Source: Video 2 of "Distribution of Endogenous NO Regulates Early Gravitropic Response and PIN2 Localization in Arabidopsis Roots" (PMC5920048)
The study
The authors ask whether endogenous nitric oxide (NO) has a part in root gravitropism in Arabidopsis thaliana seedlings. They alter NO with drugs, turn the seedlings by 90°, and follow root tip angle and growth with automated image analysis.

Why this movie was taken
It shows individual roots after gravistimulation in the presence of cPTIO, a chemical that scavenges NO. The label in the frames reads "1.0 mM cPTIO treatment". Four roots, one above another, lie roughly horizontally with their tips to the right; gravity is presumably towards the bottom of the frame. Three-day-old seedlings (Col-0 background) were treated for 60 min before rotation. Greyscale images from infrared-sensitive CCD cameras, no fluorescent marker. In the assay, images were taken every 2 min for 8 h at 100 px/mm; the movie has only 25 frames, with no clock or scale bar, so its frame interval, exact span and displayed scale are not known.

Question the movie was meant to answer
How does each root tip grow and orient over time after the 90° turn under this treatment?

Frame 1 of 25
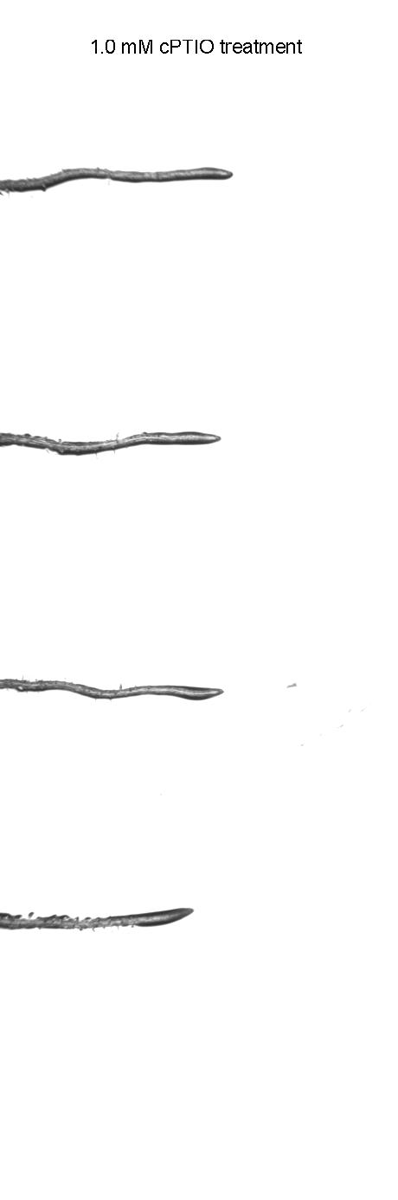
These four Arabidopsis primary roots have just had their growth axis turned across gravity, and none yet shows a clear downward bend. The apical stretches are smooth and taper to the tip, where the cap and meristem lie and cells begin to elongate; short projections farther back, clearest on the lowest root, are probably root hairs marking tissue that has finished elongating.

From other work, starch-filled amyloplasts in the columella cells of the cap settle onto the new lower side within minutes, and PIN carriers then send more auxin along the lower flank. Auxin restrains elongation there, so the faster-growing upper flank bends the root downward, usually over several hours. None of these molecular steps is visible here.

The roots have had cPTIO for an hour to lower their NO, though the frames carry no NO readout and seedlings gradually use cPTIO up (PMC3756283). The test is whether these roots can still elongate, and whether they can still grow unequally on their two flanks. Slow bending could reflect either fault, so growth and angle must be read together.

The roots do not start identically: the upper two tips are nearly level, the third runs slightly downhill but ends in a tip that is level or faintly raised, and the lowest points about 15° upward. The gentle waves in the older tissue probably record growth before rotation, so each root is best judged against its own starting angle.

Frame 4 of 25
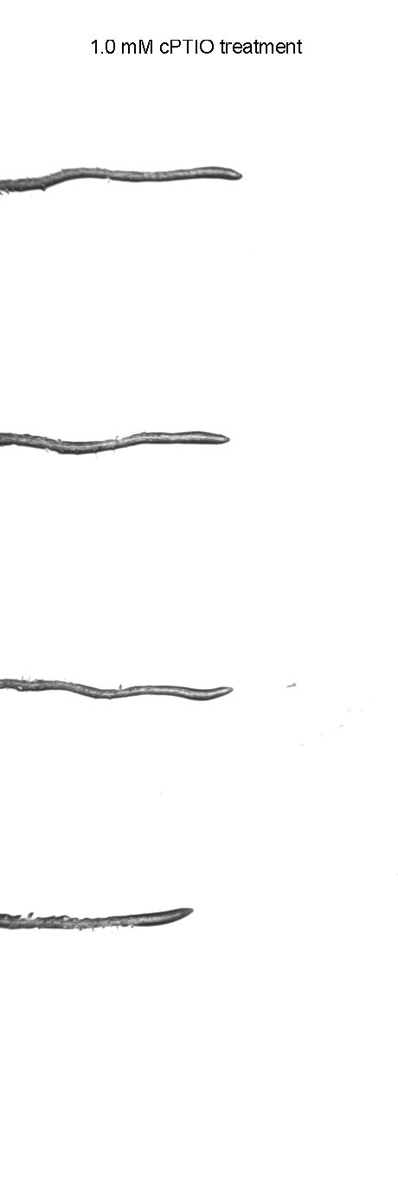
Three of the four roots are still elongating with NO scavenged, so cPTIO has not shut growth down in general, but their flanks are not yet growing unequally in a shared direction. The upper three tips each advance by roughly one root width while the hairs and kinks behind them stay put, which places the new length in the apical growth zone, where cells expand by turgor as their walls yield.

The top root begins a slight downward curve, to about 10°, so its upper flank is probably outgrowing its lower one. The second extends almost straight. The third, which began nearly level at its tip, turns to a little over 10° upward, so its lower flank must be elongating faster, opposite to a gravitropic response. That could mean a weakened or misdirected auxin asymmetry, but nutation or contact with the medium could also do it.

The lowest root neither lengthens nor turns visibly. Because bending requires elongation, its unchanged angle says little about gravity sensing; drug sensitivity or injury could have stalled it.

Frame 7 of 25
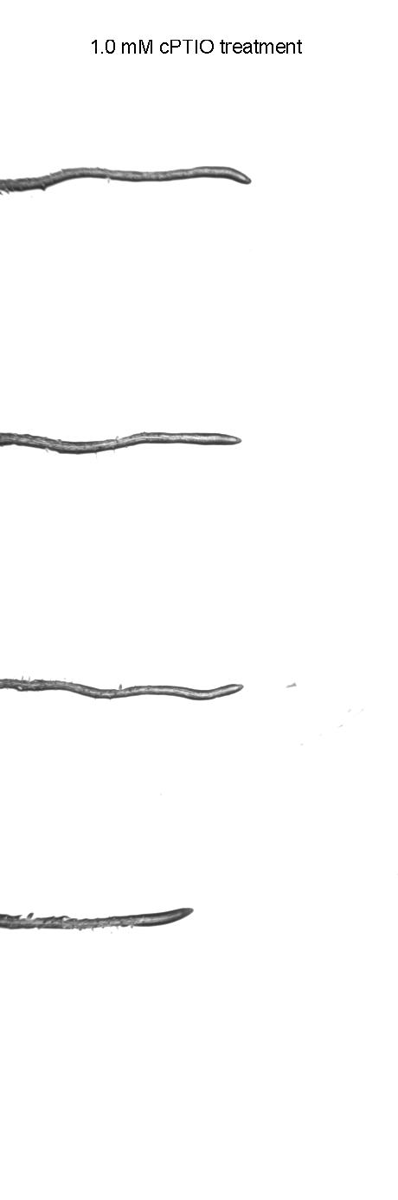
The top root is now building a clear gravitropic bend, about 24° below level, while the second elongates at a similar rate with only the faintest dip and the third stays turned upward. NO scavenging therefore hasn't abolished downward bending in every root, and slow growth alone cannot explain why the second root stays so nearly level. Each of the three growing tips again advances by about one root width.

In the top root the curve steepens from frame to frame just behind the tip, so upper-flank cells there are outgrowing lower-flank cells. In Arabidopsis, gravitropic curvature usually starts in the distal elongation zone, which fits this position. The second root's tip sinks to no more than about 5° below level and gets no further, perhaps because its auxin asymmetry is weak or delayed, so its flanks remain close to balanced.

The third root still points a little over 10° upward but no longer turns much further. Its tip grows away from the earlier bend, which stays behind in the tissue, so the upward turn was probably a transient imbalance. The lowest root remains stalled and uninformative about gravity sensing.

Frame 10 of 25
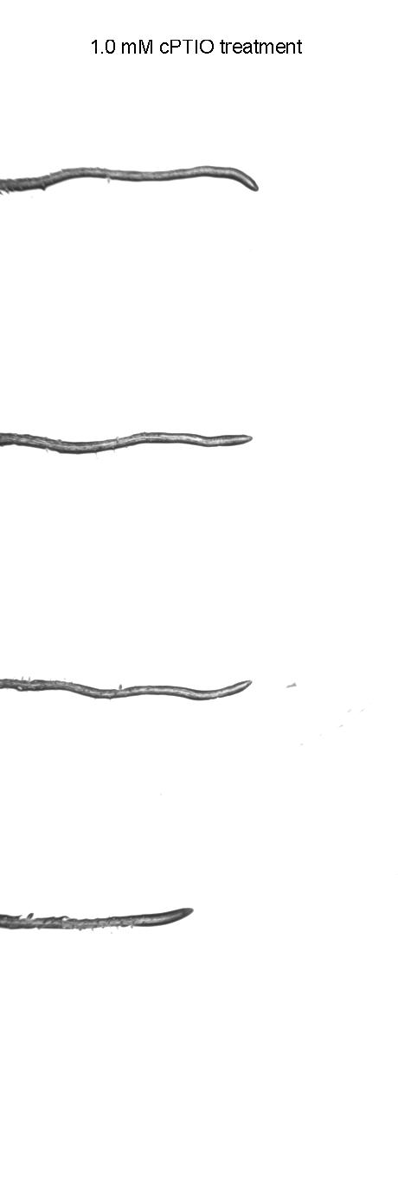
The three growing roots now steer in different directions while elongating at much the same rate, about one root width each, so the variation lies in how growth is shared between flanks rather than in how much growth occurs. In the top root the upper flank keeps outgrowing the lower, and the tip now points roughly 40° downward.

The second root gives up its faint dip and breaks the wrong way: a shallow bend forms about four root widths behind the tip, turning the apex some 5° upward. The tissue just behind that bend sinks as the apex lifts, so faster growth of the lower flank is one explanation and buckling of a root that pushes against resisting medium is another. The third root also turns further up, to about 25°, so its upward imbalance was not transient after all.

With NO scavenged, auxin asymmetry in these two roots may be too weak or disordered to override spontaneous waving. Their older tissue already undulates, so the new bends could be further waves. Untreated roots in the companion control movie also start with waves, yet all four tips there point downward by this frame number, so waving alone is an incomplete explanation. The lowest root remains stalled.

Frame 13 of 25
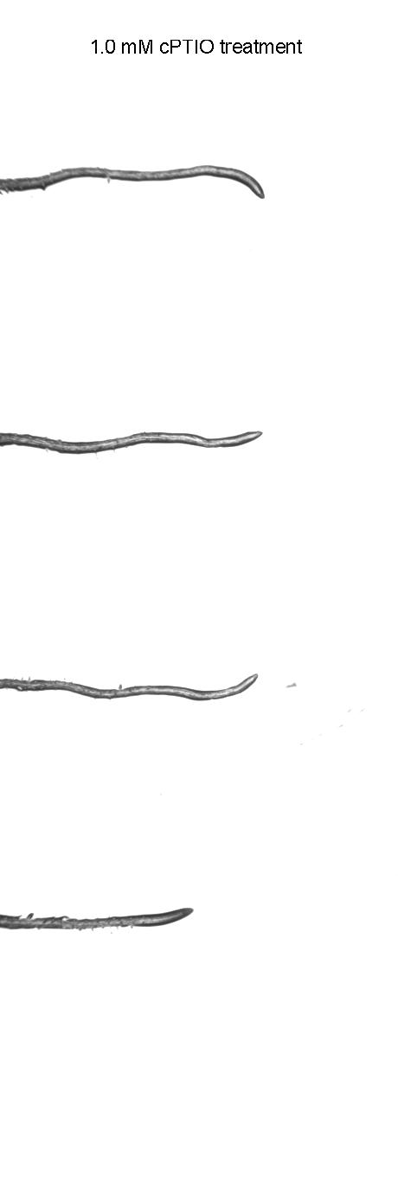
The roots can still build strong growth differences between their flanks with NO scavenged, but the direction of those differences isn't consistently tied to gravity. The top and third roots now curve almost as mirror images: the top tip steepens to about 50° downward, while the third climbs to nearly 40° upward. Each adds close to one root width of length, as does the second, whose tip lifts to about 17°.

The third root's bend is now steeper than any wave in its older tissue, so ordinary waving explains it less well. Its lower flank keeps outgrowing the upper, perhaps because the auxin asymmetry is reversed or some other growth bias outweighs it; contact with the medium remains possible.

In untreated Arabidopsis, auxin-reporter work indicates that the lateral gradient disappears once the tip is about 50° from vertical, and the remaining curvature proceeds without it (PMC7601833). The top root has turned past that angle and keeps bending, so it may have entered this second phase. The lowest root remains stalled.

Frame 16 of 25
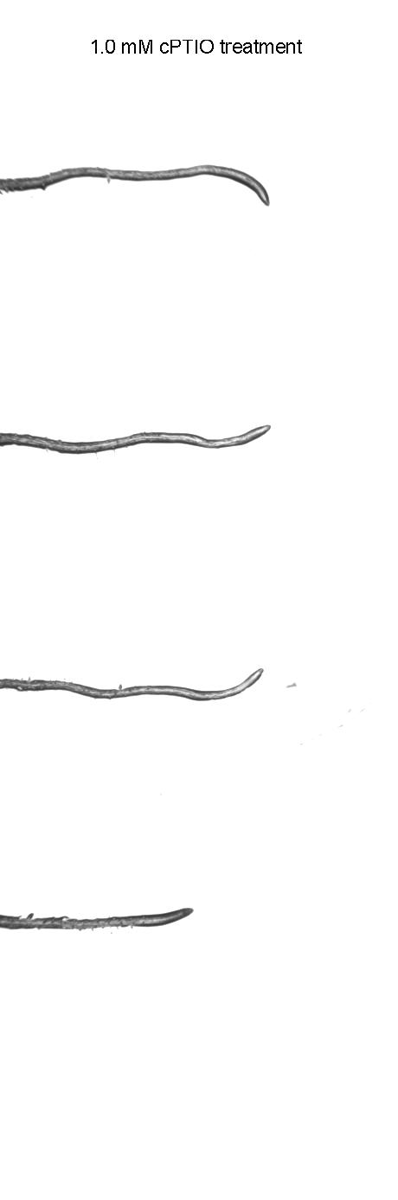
The top root keeps turning toward vertical while the second and third keep growing away from gravity, so the opposing growth biases persist rather than being corrected. Each growing tip adds a little under to about one root width of length. The top tip steepens to about 60° downward by continued faster elongation of its upper flank. The second lifts further, to about 25° upward, while the third gains only about 5°, to a little over 40° upward, and advances mostly along the direction it already points, so its flanks are now closer to balanced.

That near-balance is telling: a tip pointing upward should still have amyloplasts displaced from their resting position, and in untreated roots this normally drives downward correction. Here none is visible, perhaps because NO scavenging weakens the step from sensing to auxin asymmetry, though contact with the medium could also hold the tip's course. The lowest root remains stalled.

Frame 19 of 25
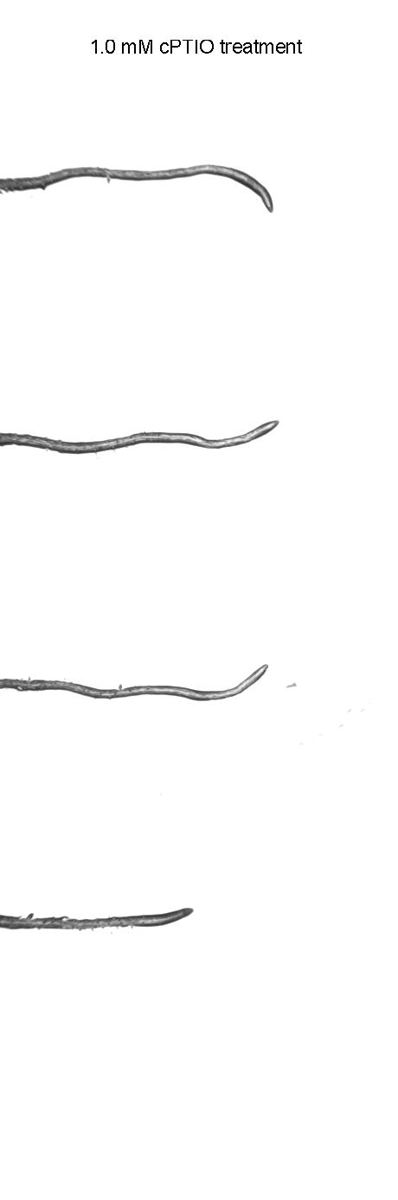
The second and third roots are losing most of their flank-to-flank growth difference, while the top root is still turning. The top tip steepens by a further 8° or so, to between 65° and 70° downward, about as much as in the previous three frames, and the turn is now concentrated in a short bend about two root widths behind the tip. Its upper flank there must still outgrow the lower. In untreated roots this late part of the response continues after the auxin gradient has gone (PMC7601833), so it may not depend on a fresh gravity signal.

The second and third now extend mainly along their own axes, at just under 30° and a little over 40° upward. Nearly straight new tissue forms ahead of their bends, so their upward bias has largely faded.

What is missing is downward correction. Both upward tips should still be displaced enough to drive it, so gravity sensing or its conversion into auxin asymmetry may be weak with NO scavenged. Mechanical guidance by the medium remains possible.

Elongation rates also begin to differ: the second root gains about one width, the third clearly less and the top perhaps slightly less. Slower growth would delay correction in the third, but cannot explain its absence in the second. The lowest root remains stalled.

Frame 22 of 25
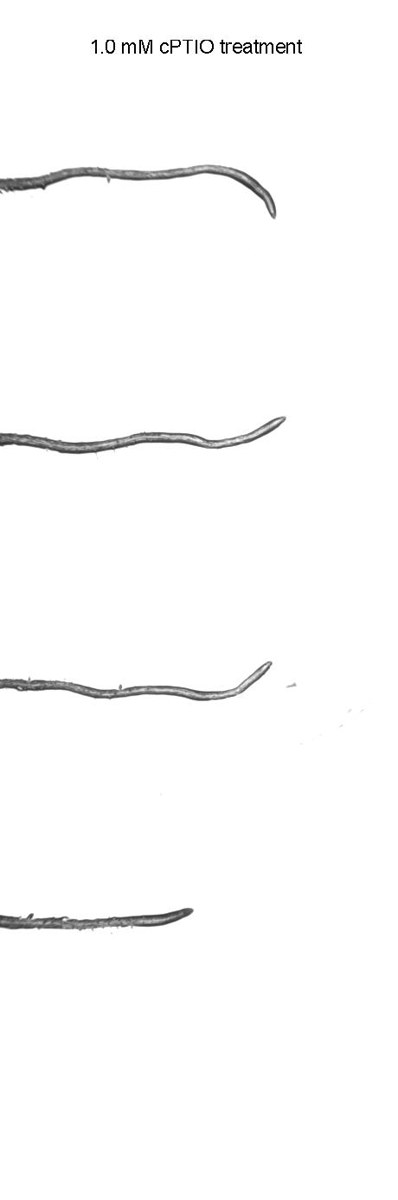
The three growing roots now mostly hold their headings, so the cells on opposite flanks are elongating nearly equally while the tips stay far apart in direction. The top tip extends at about 70° downward with little further turning, the second at about 30° upward and the third at roughly 40-45° upward. The two upward bends stay in place as straighter tissue lengthens ahead of them.

The second root is the strongest evidence for weak gravity steering: it still gains a little under one root width, as the top root does, yet shows no downward correction. The third gains only about half to two-thirds of a width, so slow elongation could hide a weak correction there. NO scavenging may be damping the auxin asymmetry, but mechanical guidance by the medium remains possible.

The top root's pause short of vertical could reflect a fading gravity signal near its resting direction, or a response too weak to finish. The lowest root remains stalled.

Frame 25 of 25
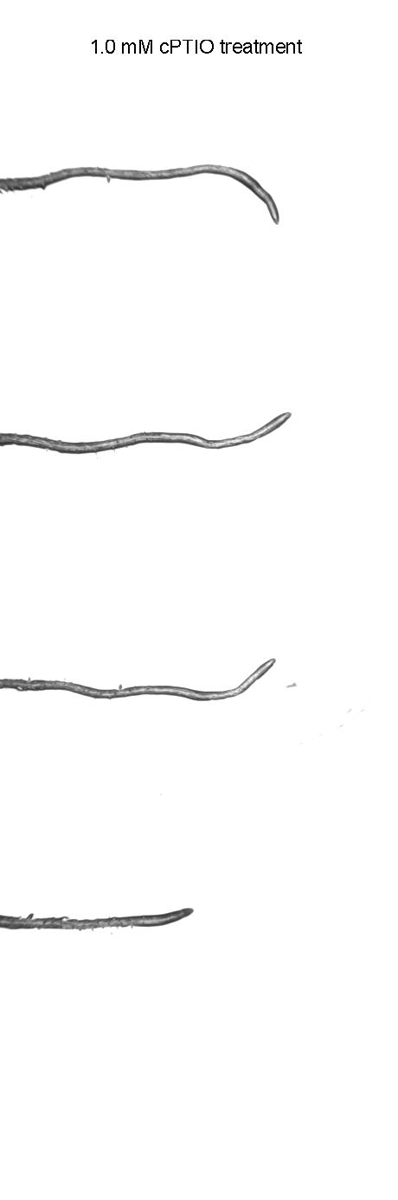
The three growing roots finish with nearly balanced flank growth and widely different headings, so they never converge on gravity. The top tip holds at a little over 70° downward without closing the remaining gap to vertical. The second keeps extending at nearly 35° upward and the third at about 40° upward, their bends left behind in tissue that changes shape very little. The second and top again gain roughly two-thirds to three-quarters of a root width, and the third less than half, so elongation is slower than early on but has not stopped.

Across the movie, these roots could elongate and bend with NO scavenged, but only one made a sustained downward turn. In the companion control movie all four untreated roots end steeply downward and none slows over the same number of frames, so both the scatter and the slowing go with the treatment. Gravity sensing, auxin redistribution or the growth response to auxin could be impaired; root shape alone cannot separate them. Mechanical guidance and cPTIO side effects also remain possible, and restoring NO would be needed to tie the effect to NO itself. The lowest root neither elongated nor turned visibly, so it cannot be counted as a gravitropic failure.

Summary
A root reorients by elongating unequally on its two flanks. From other work, amyloplasts in the cap settle, auxin shifts to the lower flank and slows growth there, and the tip turns down; none of these steps is visible here. The frames carry no clock, so timing is by frame number. Under the NO scavenger, three of the four roots lengthened by roughly six to seven root widths. The top root began to curve down by frame 4, bent clearly by frame 7, passed 50° near frame 13 and 60° soon after frame 16, and levelled off a little above 70° from about frame 22. The second dipped no more than 5° by frame 7, then reversed and rose to nearly 35° upward. The third began almost level, reached a little over 10° upward by frame 4, paused, then climbed to about 40° by frames 13-16 and held there. Flank growth became nearly balanced first in the third root, then the second, and in the top root only near the end. Elongation slowed with time, most in the third root. The lowest root never visibly grew or turned.

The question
The movie answers this partly. Under 1.0 mM cPTIO the growing roots elongated but did not orient together: one turned strongly downward without reaching vertical, and two turned upward and showed no correction. Frames 7 and 13 show the headings separating, and frames 22 and 25 show them held. The second root is the strongest case, because it grew at least as much as the top root yet made no lasting downward turn. The lowest root says only that it stalled. In the companion control movie, all four untreated roots end 73-92° below level, including one that began about 19° upward, so the divergence here is not what untreated roots do. The second 1.0 mM movie is milder: three of its four roots turn steeply down and one ends level. At 0.2 mM three of four turn upward and one bends down late. The direction therefore varies from root to root and does not simply worsen with dose in these few roots. In another study 1 mM cPTIO also reduced wild-type root bending, and so did an NO donor (PMC8197844). None of these movies can show that NO loss, rather than a side effect of cPTIO, caused the scatter.

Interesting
1. In the third root, the smooth upward arc of frame 13 becomes a tighter bend behind a straight apex by frame 25, while the tissue just behind the bend flattens by a few degrees. Autostraightening could flatten that older part, but would not by itself tighten the bend; a root pushing against the medium could do both. Confidence in either is low. Tracking surface marks, and repeating the test with roots free of contact, would separate them.

2. Elongation in the last third falls to about three-quarters of its early rate in the top and second roots and to about half in the third. Three of four roots slow in each of the other two cPTIO movies, whereas no control root does and most speed up. That points to the treatment rather than to handling or drying in general, though plates could differ. Whether lost NO or cPTIO toxicity is responsible is open; spent-scavenger and washout controls, with cell-length and viability measurements, would test it.

3. The stalled root has hair-like projections unusually close to its tip at frame 1, so its elongation zone may have shortened before filming began. Confidence is low to moderate. Imaging from before treatment, with viability and cell-cycle markers, would show whether cPTIO or earlier injury stopped it.

